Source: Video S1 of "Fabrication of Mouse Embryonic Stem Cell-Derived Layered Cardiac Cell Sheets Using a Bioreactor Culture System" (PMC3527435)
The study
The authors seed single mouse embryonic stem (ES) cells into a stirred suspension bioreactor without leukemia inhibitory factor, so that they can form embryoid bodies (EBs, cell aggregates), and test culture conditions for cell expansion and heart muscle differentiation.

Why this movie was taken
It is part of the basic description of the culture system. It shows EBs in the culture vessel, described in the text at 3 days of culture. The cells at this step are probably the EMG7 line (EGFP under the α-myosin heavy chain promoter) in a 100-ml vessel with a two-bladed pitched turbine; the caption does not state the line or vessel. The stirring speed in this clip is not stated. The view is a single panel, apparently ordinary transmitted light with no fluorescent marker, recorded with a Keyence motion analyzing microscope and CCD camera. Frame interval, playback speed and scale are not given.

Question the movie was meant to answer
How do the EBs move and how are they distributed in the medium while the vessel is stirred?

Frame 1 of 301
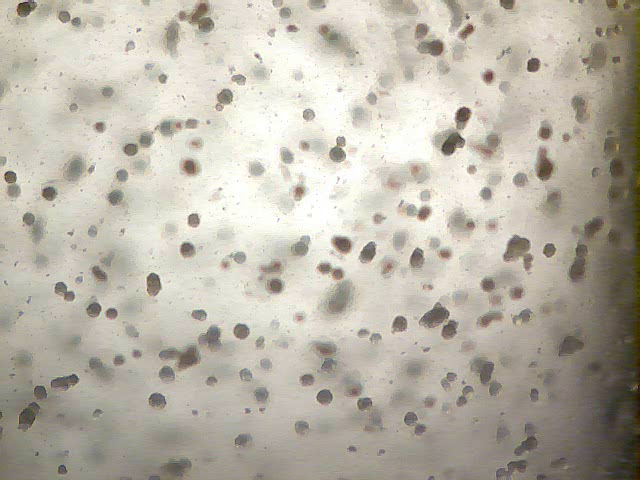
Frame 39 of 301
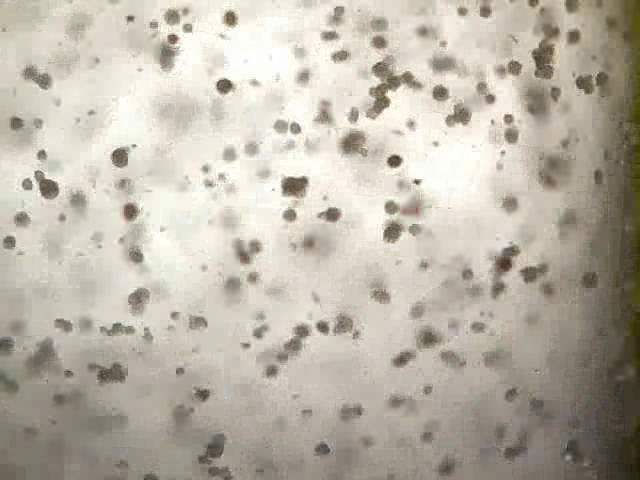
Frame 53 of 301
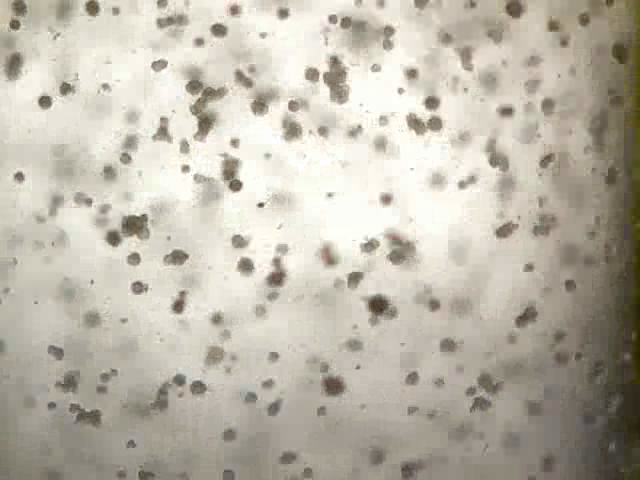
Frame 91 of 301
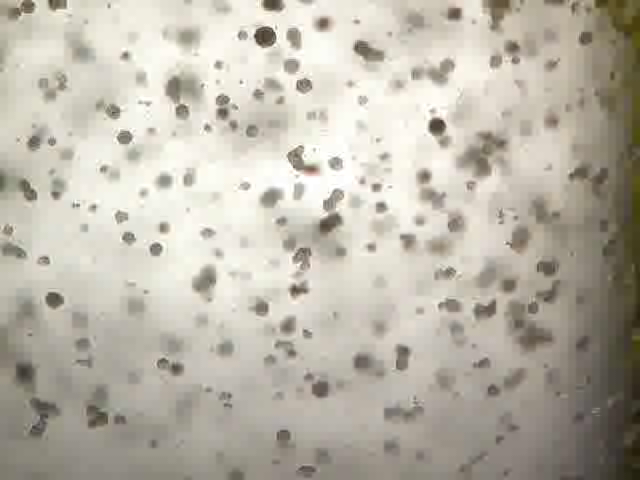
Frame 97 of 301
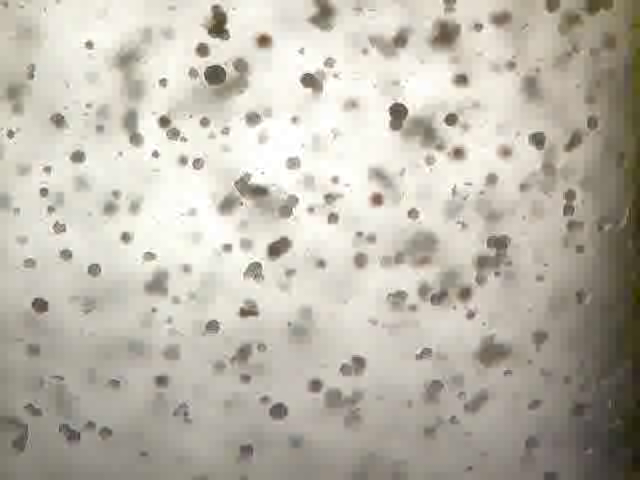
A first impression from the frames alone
Sideways drift fades about threefold while the population switches from mostly sinking to mostly rising. The notes measured mean drift falling from about 19 to 6.5 pixels per new image, while the majority of moving EBs changed from sinking to rising. A slower camera would shrink both components equally, and a stopped impeller would be expected to favour sinking. Neither explains a weaker swirl with more lift. Candidates, all inference, are a slow wandering of the impeller circulation (low-frequency instabilities are known for pitched-blade turbines), a secondary flow during spin-down, or convection from lamp or wall heating. It matters because lift for EBs may not follow nominal stirring speed. The background mentions no change in stirring.

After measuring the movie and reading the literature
A rising current sweeps through slowing embryoid bodies
In this one stirred-culture clip the sideways drift of the cell clusters really does fade about threefold and most clusters are rising by the end, but the rise comes mainly from one patch of upward-moving fluid crossing the view rather than from sinking clusters turning around, and the cause of the slowing cannot be tested without a clock.

The cause of the slowing cannot be tested here: there is one clip, one large transition, no clock, no stirring log and no depth measurement. What follows is about motion that was seen.

Embryoid bodies (EBs) are slightly denser than medium, so flow keeps them suspended. The first reader saw sideways drift fade while most EBs changed from sinking to rising. Both numbers hold. Among 153 distinct images, median drift fell from 20 to 6 pixels per image and the rising share went from about a quarter or less to over three quarters; block correlation gave the same drift fall.

The camera is not the sole cause: wall and background stayed put, EB size was constant, and typical vertical speed was the same at start and end. Slow, middle and fast EBs all slowed, and EBs linked between images slowed in every part of the movie.

The 'population switch' is mainly not EBs turning around. A rising region swept leftward at about 11 pixels per image (7.7-13.5) while drift was 13.4. Halfway, 74% of right-edge EBs and 6% of left-edge EBs were rising. Of 205 tracks overlapping the transition, 171 kept their direction, 7 turned from sinking to rising and 8 the other way. In 4,053 image-to-image links EBs were, if anything, accelerating downward while the fixed view trended upward. Fluid with different vertical motion replaced what was there.

Several measurements limit this. The moving pattern explains only about a quarter of vertical variation. The top of the view changed before the bottom, and the middle band showed no clean front. Individual EBs also changed vertical speed early on. So the region evolves, is tilted, or lies at several depths, and simple carriage by the swirl is only one possibility.

A rough clock, that larger EBs hardly out-sink smaller neighbours (synthetic check), suggests slow-motion playback, but it assumes EB density and varies between quarters of the movie. A fluctuation of stirred flow and a spin-down both remain open; heating is unlikely but untested.

The paper says only 'turbulent flow', and the figures viewed plot no velocities. Nearest known work measured blade-phase-dependent speed and up and down loops in a stem-cell spinner flask and another bioreactor. This is one more instance of unsteady stirred flow. It does not show that lift departs from stirring speed.

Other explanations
A. Recording rate or magnification changed. For: irregular repeated frames; an unrecorded rate change could add to the fall. Against: median |dy| 3.9 px at start and 4.0 at end while drift falls threefold; size and wall fixed. As sole cause 0.03.
B. Depth shift. For: depth is unresolved, directions overlap in view, vertical model leaves three quarters of variance unexplained. Against, for the slowing: quantiles all fall, sharp (22.7 to 6.4) and blurred (18.5 to 7.0) EBs slow alike, linked EBs slow. Main cause of slowing 0.1; may contribute to the vertical mix.
C. Spin-down or lowered stirring with secondary circulation. For: steady fall, no blade period found. Against: the vertical change is a sweep rather than a simultaneous response. Fits do not discriminate. 0.35.
D. Blade-passage fluctuation or slow wandering of circulation. For: other vessels show blade-phase-dependent velocity and up/down loops. Against: no cycle completed, no period seen, no stirring log. The two forms cannot be separated. 0.45 together.
E. Lamp or wall heating. For: nothing direct. Against: rising EBs already at image 5, a patch by image 15-43 and a leftward sweep. Not tested by dimming the lamp. 0.03.
F. EBs becoming lighter. Against: few turn from sinking to rising (7 of 205 tracks) and size matters little. Under 0.01.

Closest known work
Nearest opened: PMC4184809 (passages), PIV in a spinner flask for mouse iPS culture at 20-45 rpm. Same: stirred stem-cell vessel; flow out, down the wall, inward at the bottom and up in the centre; velocity and vertical direction vary with impeller phase and speed; swirl near solid-body rotation. Differs: phase-averaged tracer flow, other impeller, no aggregates tracked.
PMC4015722 (opened, passages): PIV in a 3 L stirred bioreactor; periodic velocity change with blade passage, trailing vortices, up and down streams at the wall. Differs: upward-pumping marine impeller, swirl component not measured.
PMC10992254, PMC7805206: not opened, openings seen only; impellers and aggregates.
Left as new: only that, in one clip, an upward region sweeps through the view as EB drift fades. Searches for pitched-blade instability and swirl decay after a stop gave no direct match, so those mechanisms rest on established knowledge.

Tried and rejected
Camera move, zoom or rate change as sole cause: rejected. Individual EBs turning around as the main mechanism: rejected by 205 tracks and 4,053 links. A single clean front carried rigidly at drift speed: not supported, since height bands differ and the best moving-frame factor is 0.5. Blade period: none found, time base unknown. Decay law as a test of spin-down: uninformative. Camera frame rate from literature: nothing relevant. Settling as a clock: works on synthetic images but slopes differ between quarters and density is assumed.

